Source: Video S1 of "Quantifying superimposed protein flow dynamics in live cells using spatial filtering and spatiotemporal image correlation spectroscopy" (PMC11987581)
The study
The authors process fluorescence time series with spatial filters before a correlation analysis (STICS) that measures protein flow, and test this on simulations, myosin in endothelial cells and podosomes in dendritic cells.

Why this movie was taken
To show the filters on a live cell. It appears to be an hTERT-immortalised human umbilical vein endothelial cell stably expressing mRuby3-MYL9 (myosin regulatory light chain, reporting both active and inactive nonmuscle myosin II), untreated, in widefield fluorescence. The same cell is shown in grey three times: left, Original Image; middle, Gaussian Filtered (blurred, sigma 7 pixels); right, Heterogeneity Map (each pixel compared with and divided by its local mean, kernel 8 pixels, about 1.7 µm). Brightness on the right is therefore not absolute intensity. Frames are 15 s apart; the printed clock runs from 00:00 to 24:30 min:s. Scale bar length not stated for the movie.

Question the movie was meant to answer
What features and changes of the myosin signal over time can be seen in each version of the same images?

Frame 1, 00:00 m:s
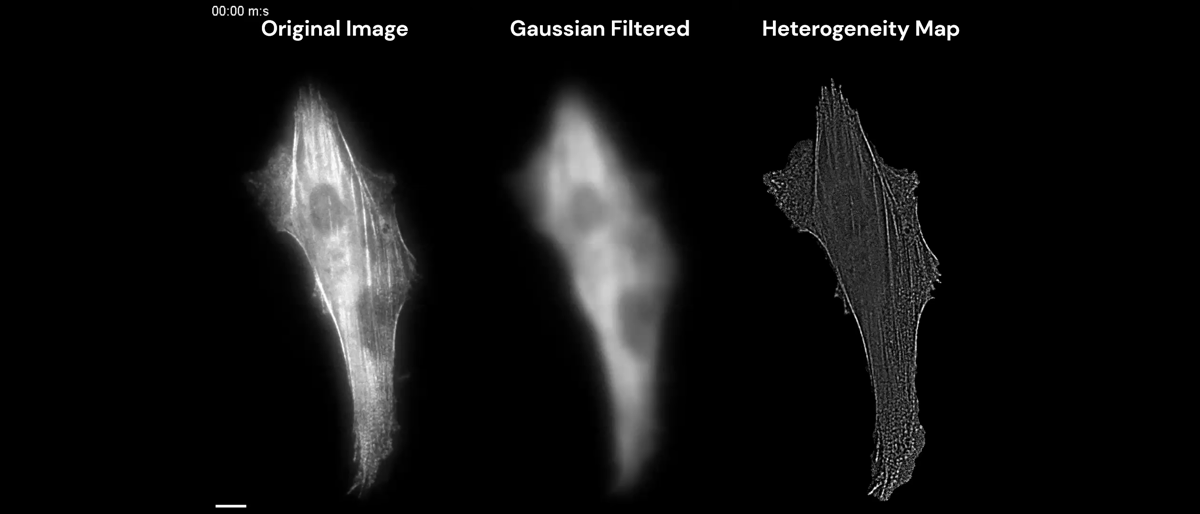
This endothelial cell shapes itself and grips its substrate with contractile actomyosin. From other work, phosphorylation of the regulatory light chain favours unfolding of nonmuscle myosin II and its assembly into short bipolar filaments, which slide antiparallel actin and tension stress fibres anchored at focal adhesions. MYL9 marks folded, inactive myosin too, so the signal reports where myosin is, not how hard it pulls. The experiment asks whether flow of assembled myosin can be separated from the diffuse pool and from slow changes in cell thickness.

At the start the cell is spread, elongated and already under organised tension, probably. Long parallel stress fibres run along its axis, some passing over or under the nucleus, which largely excludes myosin and appears as a dim oval. Thick myosin bundles line the inward-curving edges between protrusions, as expected of a contractile cortex strung between adhesions. Thin lamellae on both flanks and at the narrow end carry scattered puncta, probably small myosin filament clusters, which the heterogeneity map reveals despite their low intensity. The blurred version keeps mainly the broad pool, brightest in the cell body, where thickness adds signal; a second dim patch toward the narrow end is probably thinner cytoplasm. Direction of migration cannot be judged yet.

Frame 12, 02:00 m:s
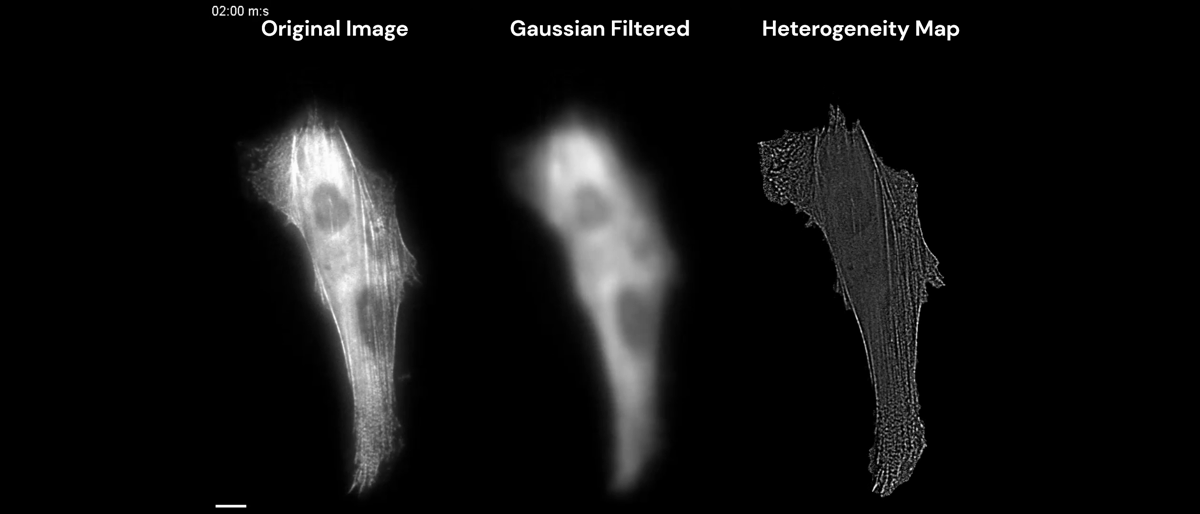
The cell is pulling in its end nearest the nucleus while advancing a lamella beside it, so it is remodelling its outline under tension. That end shortens progressively over the two minutes, leaving thin spikes beyond the receding margin, probably retraction fibres still stuck to the substrate. The nucleus and the far narrow end hardly move, so this is local retraction and not yet translocation. Adhesions there have probably slipped or released, letting the stress fibres they anchored shorten.

MYL9 signal rises in the shortening region in both original and blurred images, while fibres there stand out less in the heterogeneity map. That fits compaction and thickening of the cytoplasm, though myosin recruitment could contribute. The adjacent lamella spreads outward and toward the retracting end, carrying a mesh of myosin puncta; actin polymerisation probably drives it. On the opposite flank, stress fibres persist, and a small protrusion becomes spikier.

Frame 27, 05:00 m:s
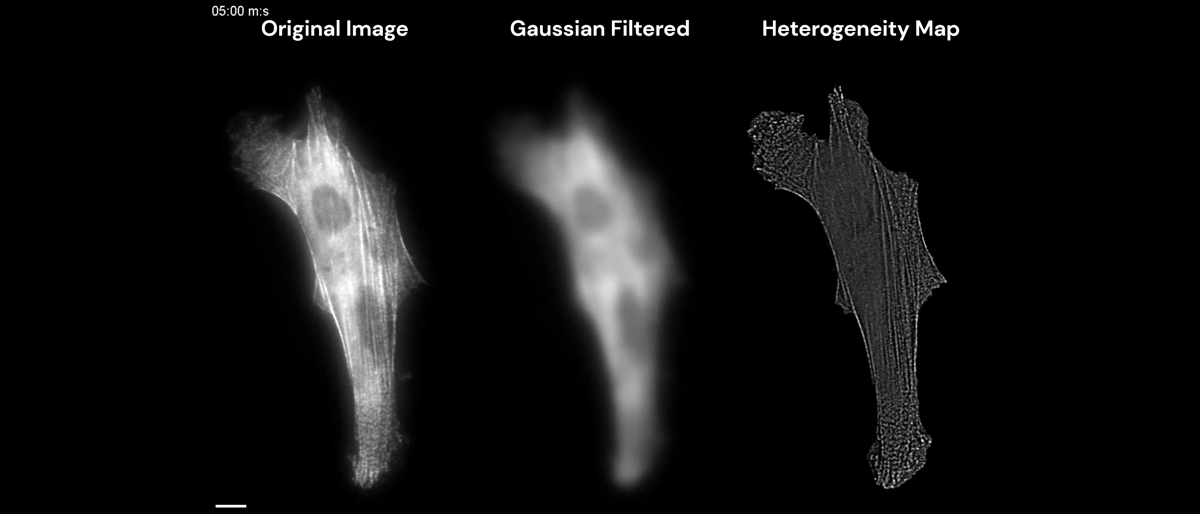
The cell has switched from retracting to re-extending at its nucleus-proximal end. Shortening ends early in the interval; new lamella then grows outward along the retraction fibres and, by 05:00, fills in beside them. Those fibres were probably still adherent and offered ready attachment sites, with actin polymerisation driving the advance. MYL9 signal behind this margin falls as it spreads, most clearly in the original and blurred images, which supports the earlier reading of compaction, now relieved by thinning; myosin dispersal could contribute.

The neighbouring lamella advances further, and the edge at its base becomes a smooth, myosin-lined arc. Further along the same flank, a small thin lobe spreads at about 02:30, then draws back by 05:00 to a little tented point, so this protrusion failed to hold its ground. On the opposite flank, the spiky protrusion resolves into a single point with taut, inward-curved sides, as expected of cortical tension between fewer adhesions. The dim patch toward the narrow end becomes narrower but stays dark, while the nucleus holds its shape; it could be thin cytoplasm squeezed between fibre-rich regions. The narrow end loses its spikes and rounds up slightly.

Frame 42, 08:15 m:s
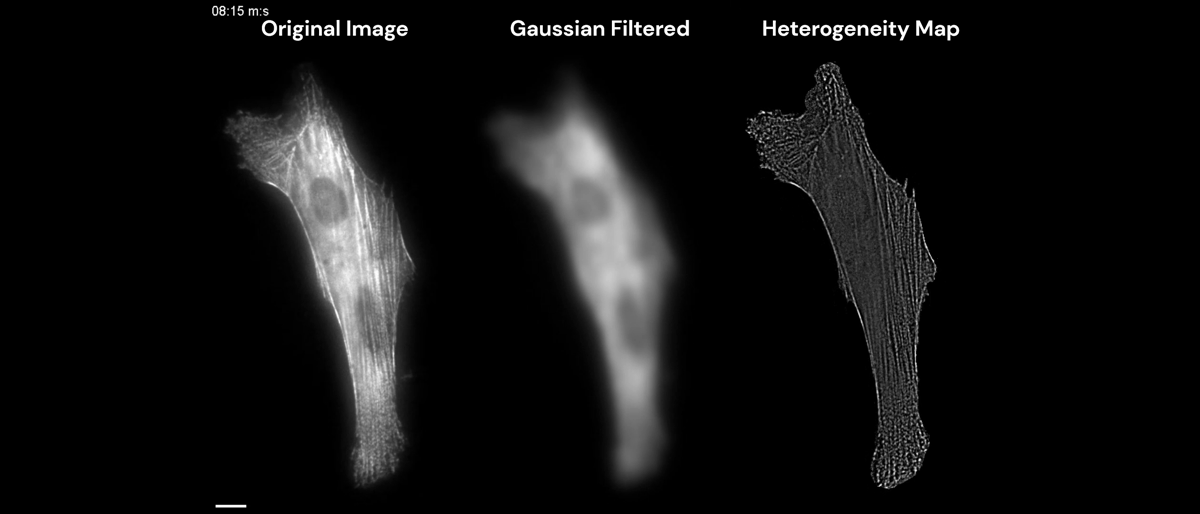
The cell is consolidating its nucleus-proximal end into a single broad front while drawing in its sides. The re-extended tip keeps advancing, and thin lamella creeps into the cleft between it and the neighbouring lamella from about 06:45, then fills much of that cleft between 07:30 and 08:15. This sheet grows out from the tip's side and the cleft's base, probably driven by actin polymerisation, while the neighbour's facing margin stays nearly still until the two meet. In that neighbour, MYL9 puncta give way to lines fanning from the cell body. Myosin filaments are probably aligning with actin into contractile bundles linked to newer adhesions, although transport of existing bundles is possible.

On the opposite flank, the parallel fibres stand out more clearly as the pointed protrusion shortens and blunts, leaving small spikes along the margin, as expected if its adhesion yields to contractile tension. The small tented protrusion on the other side also flattens. The nucleus shifts slightly toward the advancing end while the narrow end stays in place, so the cell body may be starting to move.

The second dim oval persists, elongated and crossed by fibres. A second nucleus is possible, but unproven without a DNA marker.

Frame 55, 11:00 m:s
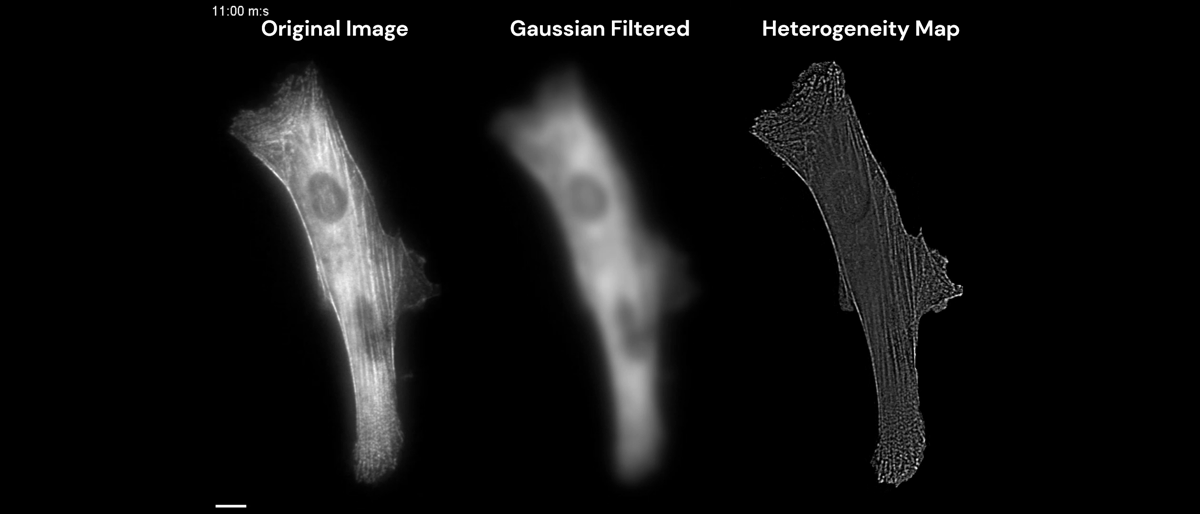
The cell has started a new protrusion on the opposite flank while the upper part of that flank pulls in. Beside the blunted point, a thin lamella emerges around 08:30 to 09:00, spreads quickly until about 10:00, then stalls. It is nearly empty of MYL9 while advancing, as expected of a margin pushed by actin polymerisation. By 11:00 MYL9 puncta occupy it and its margin has become scalloped between points. Myosin filaments are probably assembling or being carried in behind the edge, with tension building between newer adhesions. The heterogeneity map reveals these puncta; the blurred image shows only a faint bulge.

Nearer the nucleus, the same flank recedes and straightens, and its spikes shift toward the new lamella, so adhesions there have probably released or slid.

The nucleus-proximal end fills most of its cleft, and the bright bundles converging at the cleft's base fade as a punctate, shallowly concave front forms. The nucleus and narrow end move little, so the cell is reshaping locally without clear translocation.

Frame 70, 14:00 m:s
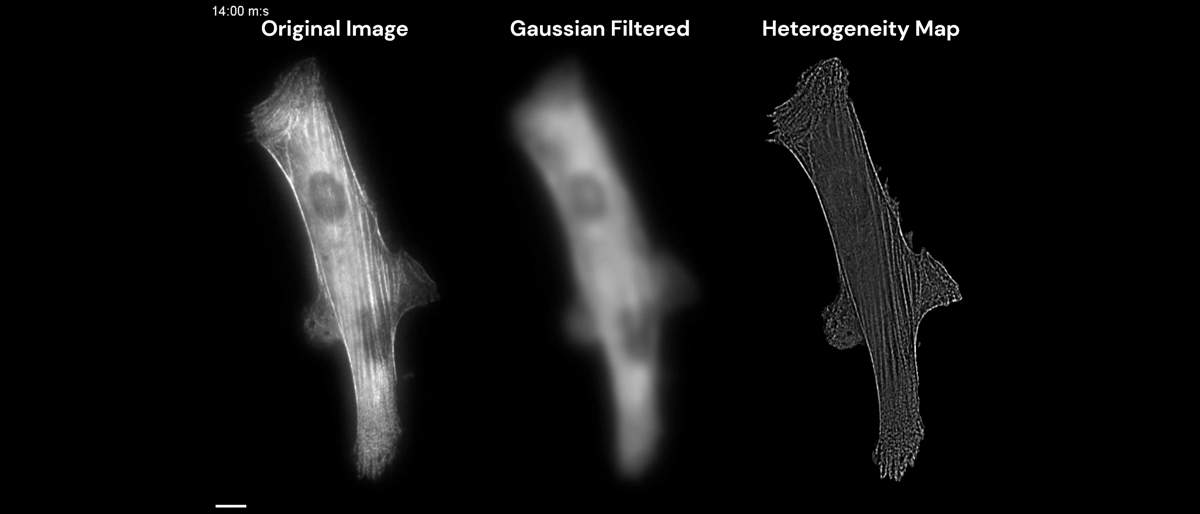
The cell has raised a second side protrusion, on the flank across from the newer lamella, while contracting elsewhere. At 11:00 only the heterogeneity map clearly shows a thin, punctate shelf there. An intense MYL9 spot appears by 12:00 and becomes a curved rim by 12:30, then dims as a rounded lobe spreads quickly between 13:00 and 14:00. The rim is probably a ruffle, with folded membrane and cortex adding thickness, although local myosin recruitment is possible. Small dim spots in the lobe could be macropinosomes formed by ruffle closure, but this movie cannot identify them.

The older side lamella stops expanding and its scallops merge into a triangle with smoother, taut sides, as expected if tension is now borne by fewer adhesions. The outer corner of the nucleus-proximal front pulls in, leaving spikes, as its MYL9 puncta give way to lines. The narrow end also becomes spikier and shortens slightly. With the nucleus nearly still, protrusion and retraction remain local.

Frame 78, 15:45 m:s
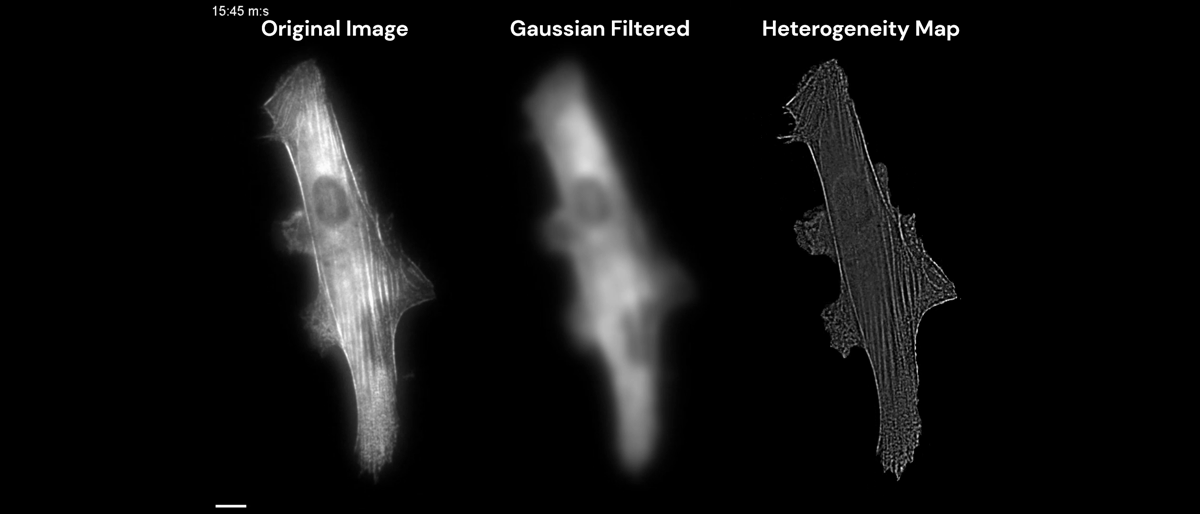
The cell is collapsing one corner of its nucleus-proximal front while sending out new protrusions beside the nucleus. The outer corner pulls inward throughout, leaving thin strands that are probably retraction fibres. MYL9 signal rises between this front and the nucleus in the original and blurred images, as in the first retraction. Compaction probably explains much of it, with recruitment possible. The nucleus shifts slightly away from the shrinking front, perhaps pushed or pulled as internal tension rebalances.

On the flank with the rounded lobe, a small thin sheet emerges beside the nucleus by 14:30, clear only in the heterogeneity map. A bright MYL9 spot marks its site at 14:45, the sheet widens by 15:15, and a curved MYL9-bright rim then forms along it at 15:30 and becomes irregular by 15:45. The rim therefore follows the first spreading here, so it is probably a ruffle raised at the edge of a sheet already advancing. The earlier lobe becomes ragged and loses its obvious dim spots. Across the cell, small punctate lamellae fill along the spiky margin from about 14:30, again clearest in the heterogeneity map.

The second dim oval loses its outline by 15:45, while the nucleus remains sharply defined. That makes a second nucleus less likely and fits a thin region being refilled or crossed by brighter material. The narrow end tapers slightly, with little change in its MYL9 signal.

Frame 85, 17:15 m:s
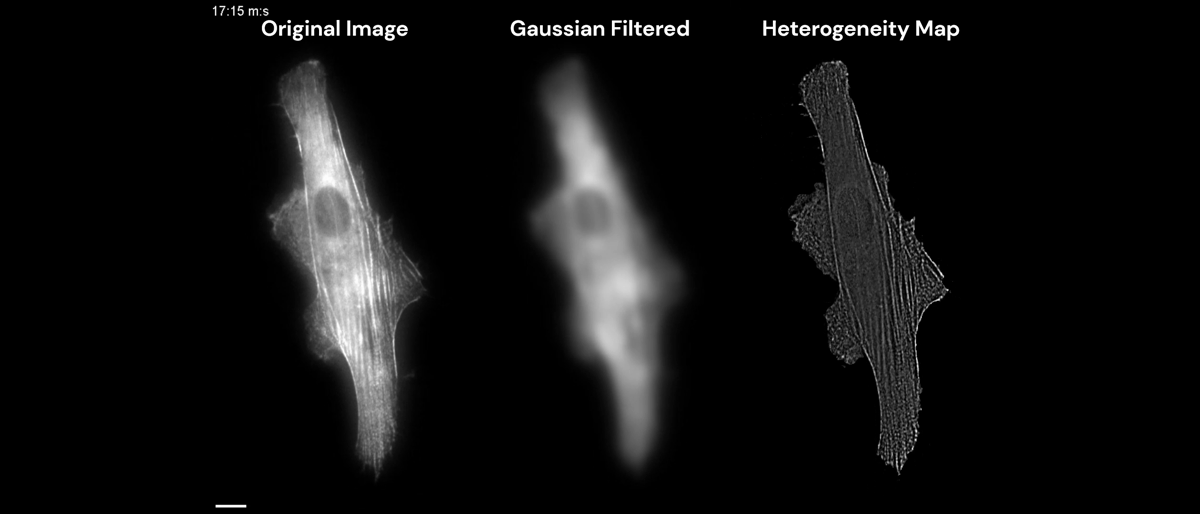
The cell is giving up the outer corner of its nucleus-proximal front and gaining lamella beside the nucleus, so its outline is being redistributed while its length barely changes. The corner draws in steadily until the front is a narrow tongue; the tip itself holds, so adhesions probably failed mainly along the side. Strands left behind are probably retraction fibres. MYL9 signal behind this front peaks at about 16:30, then falls, and the nucleus moves away from this end by about a fifth of its own length, faster than at any earlier time. Cytoplasm is probably being squeezed or pulled toward the cell centre. The narrow end does not advance either: it tapers, and its MYL9 signal begins to fade, probably through thinning or redistribution.

Beside the nucleus, the MYL9-bright rim strengthens until about 16:30, moves outward, then breaks up and dims as a broad, punctate lamella spreads along the flank by 17:00. This again fits a ruffle flattening as it spreads, probably with myosin filaments populating the sheet behind its edge. The older lobe below it rounds out.

Across the cell, the triangular protrusion's point retreats slightly while punctate lamella fills its upper side, suggesting that its tip adhesion is yielding to stress-fibre tension.

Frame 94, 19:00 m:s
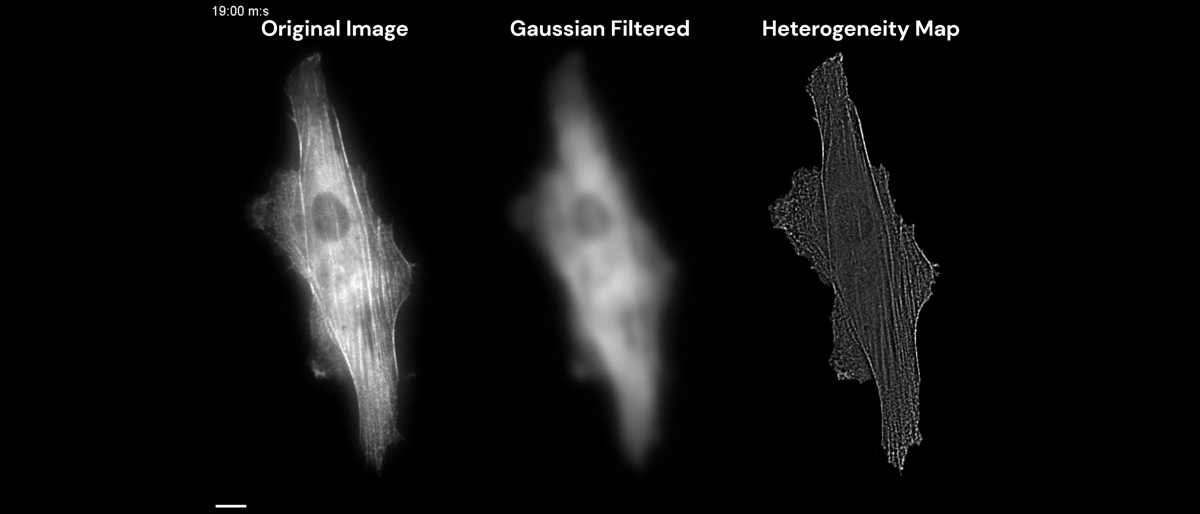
The cell is drawing in the triangular protrusion while its spreading shifts to the opposite flank. The triangle's tip shortens steadily and its base-side arm straightens, leaving a blunt, spiky bulge still crossed by MYL9-lined fibres. Its tip adhesions have probably slid or released under stress-fibre tension, supporting the earlier reading of a yielding anchor.

Beside the nucleus, the lamella pauses until about 17:45, then advances and sends out a small lobe by 19:00. MYL9 lines appear behind it, near the cell body, probably as puncta align with actin into bundles. The lower lobe grows toward the narrow end, gaining a bright tip that is probably a small ruffle.

The nucleus-proximal front narrows to a point, its outer corner still receding while the other corner edges forward. MYL9 signal falls behind it despite this narrowing, so material is probably moving toward the cell centre or thinning; local myosin loss is also possible. The nucleus barely moves.

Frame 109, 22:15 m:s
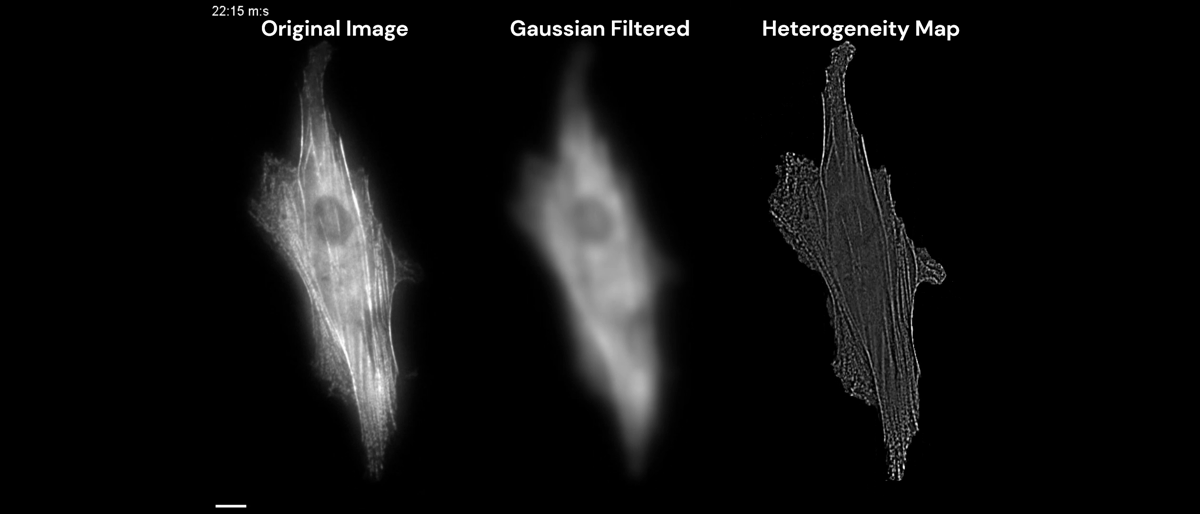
The cell is drawing its nucleus-proximal end into a slender tongue while contractile bundles shorten beside it. The tongue's tip sends out a small, punctate lobe from 19:15 and lengthens until about 20:30; after that the tip holds its position while the shaft behind it keeps narrowing, as expected if the tip found new adhesion. The long MYL9-rich bundle on the triangle's flank loses reach at its upper end, which draws back toward the nucleus as the bundle brightens. Its anchoring adhesion has probably slid or released, with myosin concentrating as the bundle contracts.

The triangular protrusion collapses to a spiky stub by about 20:30; from 21:45 a small, MYL9-poor lamella grows out along the spikes. This repeats the earlier re-extension along retraction fibres, suggesting that still-adherent strands guide new actin-driven growth.

Across the cell, the lamella beside the nucleus fills upward, and MYL9 lines extend further into it, supporting bundle formation behind the margin. The lower lobe creeps toward the narrow end and loses its bright tip, as expected of a ruffle flattening. MYL9 signal falls around the nucleus but persists toward the narrow end, so cytoplasm may be redistributing, although thinning or slight defocus could contribute.

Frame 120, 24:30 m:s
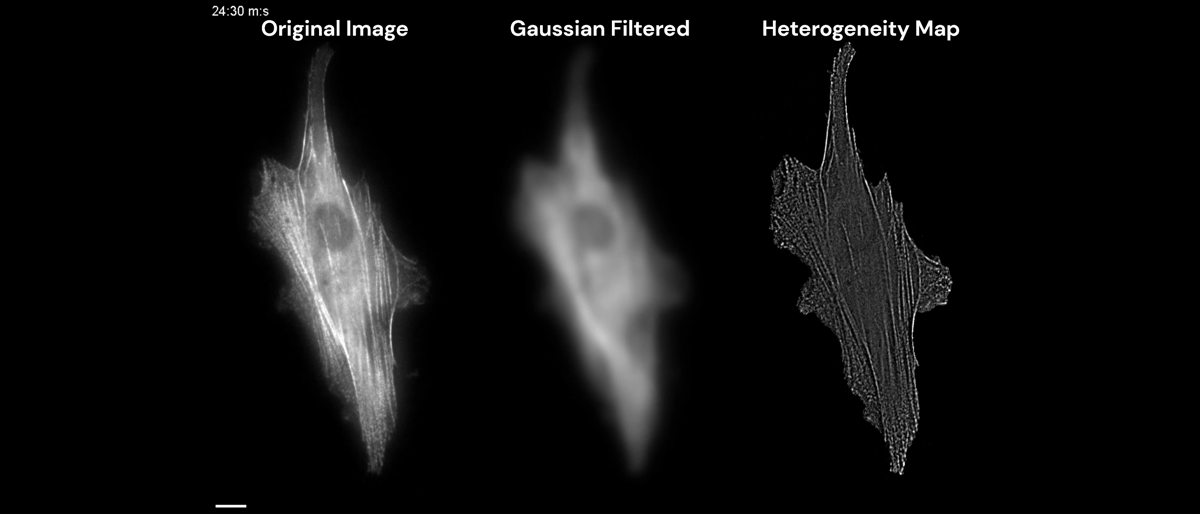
The cell is concentrating MYL9 in bundles on the flank with the larger lamellae while spreading on both sides. There, the middle of the bundle band brightens by about a seventh between 22:30 and 23:45, then levels off, and it reads as a continuous band even in the blurred image. Bundles are probably drawing together and gathering myosin; whether they also pull harder cannot be told from this marker. Lines reach deeper into the lamella beside the nucleus, whose upper margin becomes a taut, curved edge. Below it, bright MYL9 spots mark the flank margin at 22:45 and 23:15, and a rounded lobe spreads at that site by 23:30, then becomes punctate and ragged. No curved rim forms first, so a local MYL9 accumulation, probably folded membrane and cortex or recruited myosin, can precede spreading without a full ruffle.

Across the cell, the regrown lamella widens into a fan that gains MYL9 puncta, supporting myosin entry or assembly behind an actin-driven edge. The long bundle's upper end keeps retreating toward the nucleus, and the nucleus-proximal tongue thins but stays attached at its tip. The narrow end shortens slightly; MYL9 signal dips at its neck but not at its extremity. The nucleus shifts a little further toward the narrow end, ending about a third of its own length from where it started, while both ends of the cell remain extended. The cell therefore ends the movie reshaped but not clearly translocated.

